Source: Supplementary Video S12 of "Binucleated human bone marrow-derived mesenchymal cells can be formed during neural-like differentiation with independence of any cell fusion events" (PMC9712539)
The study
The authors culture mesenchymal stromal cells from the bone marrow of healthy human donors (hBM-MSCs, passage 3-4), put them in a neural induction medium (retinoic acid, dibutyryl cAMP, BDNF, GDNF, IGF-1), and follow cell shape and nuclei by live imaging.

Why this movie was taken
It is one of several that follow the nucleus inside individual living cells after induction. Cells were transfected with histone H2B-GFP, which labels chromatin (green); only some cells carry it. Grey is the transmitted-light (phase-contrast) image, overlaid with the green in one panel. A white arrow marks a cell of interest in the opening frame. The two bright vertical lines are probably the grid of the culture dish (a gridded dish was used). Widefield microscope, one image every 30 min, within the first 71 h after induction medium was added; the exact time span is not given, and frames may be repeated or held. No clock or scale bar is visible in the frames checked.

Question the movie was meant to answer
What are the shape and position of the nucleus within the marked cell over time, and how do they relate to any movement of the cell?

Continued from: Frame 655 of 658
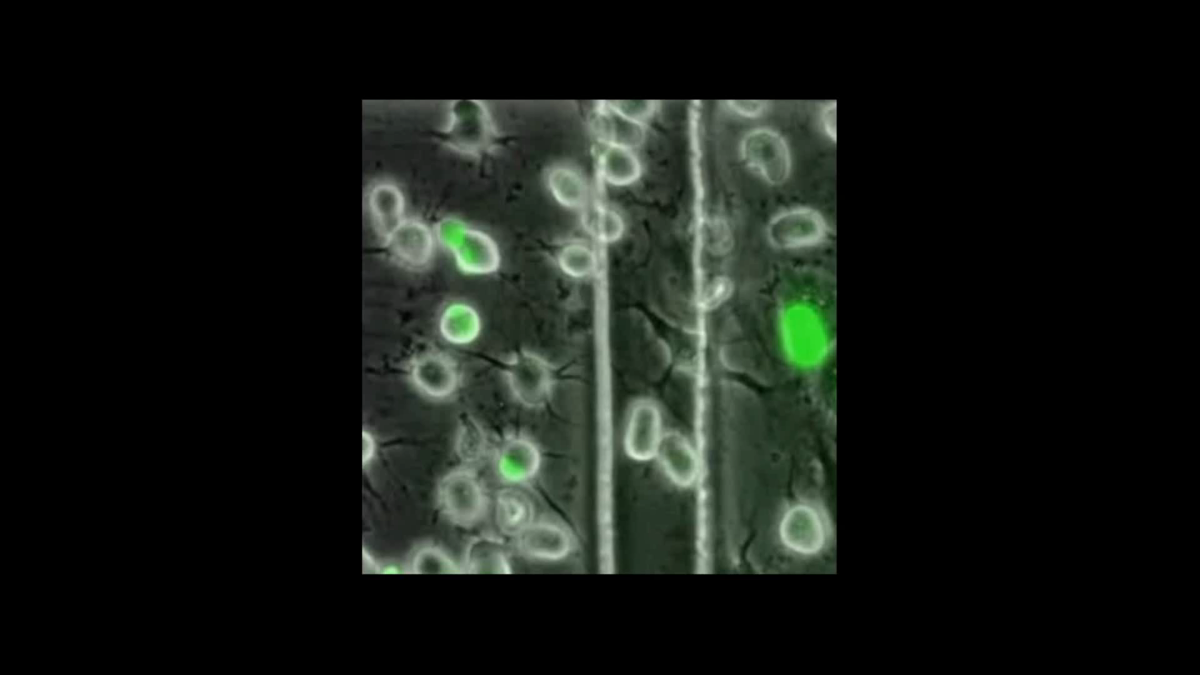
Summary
Stromal cells in induction medium lose their flat, stretched shape, and their nuclei are freed to deform and move. Contraction, weakened adhesion and cytoskeletal pull through LINC probably drive this, but none is labelled. In follow-up work on these cells, H2B-GFP nuclei in basal medium did not change shape (PMC10848534), which links the change to induction. The movie holds 79 different images, each repeated for about eight frames; at one image per 30 min, with none left out, it spans about 39 h, and the times below count from its first frame.

Early on (frames 1–261, to about 15.5 h), neighbours round up while the marked cell's smooth oval nucleus travels to and along the grid line. It then notches, folds and pivots (frames 261–361, to about 21.5 h). The marked cell rounds, and its nucleus slides to one side and becomes two-lobed (frames 361–451, to about 27 h). The cell then crawls away from the grid, with recoils, its nucleus on the advancing side (frames 451–655, to about 39 h). Some rounded neighbours spread again, one becoming a long spindle probably within one imaging interval (frame 219), and several cells show processes. No nucleus I followed showed condensed chromosomes.

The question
The movie answers partly. The marked nucleus changes from oval to kidney-shaped (frames 293–361), compact (427), then two-lobed (443–655), with the lobes apparently still joined. Its position within the cell is unreadable early, because the border is too faint to separate crawling from internal displacement. By frame 427 it has slid to one side of the rounded cell and bulges there with little migration, so nuclear displacement does not require cell travel. From frames 443 to 655 it stays on the side facing away from the grid while the nucleus moves a net 2.5 of its own lengths. About 20 of the 25 imaging steps are advances, in which the nucleus leads; in the recoils it stays on the same side and so trails. This is association in one cell; it does not show that the nucleus drives or steers movement. Across the grid, another nucleus briefly trailed (frame 593), but that cell was recoiling or spreading.

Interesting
1. Nuclear lobing reverses: another cell's nucleus is two-lobed at frame 361 and fills a round cell by 561. This could mean a soft lamina or strong local squeezing. Lobes can also lie at different depths (PMC10848534), so turning could hide them. I am moderately confident of the reversal, less so of one continuous envelope. Confocal imaging of lamin and envelope markers, with lamin A/C measurement and myosin inhibition, would test it.

2. Some processes lengthen because the body leaves an anchored tip (tapered cell, frames 511–561; spiky cell, 593–635). Neuron-like outlines may therefore arise partly from retraction or migration. I am moderately confident; true outgrowth elsewhere is not excluded. Labelling membrane, paxillin and microtubule tips would separate the two.

3. The bright nucleus across the grid changes from a narrow rod (frame 1) to a crescent (227), then an oval with roughly three times the rod's outline area in a cell that has spread flat (655). Respreading may flatten it; growth or DNA replication could also enlarge its outline, and nuclei flatten on entering S phase in other cells (PMC6726894). Enlargement looks real, because it stays distinct from its dimmer neighbour and the other nuclei I measured do not grow, although saturation may exaggerate it. Three-dimensional volume, DNA content and a cell-cycle reporter would distinguish these.

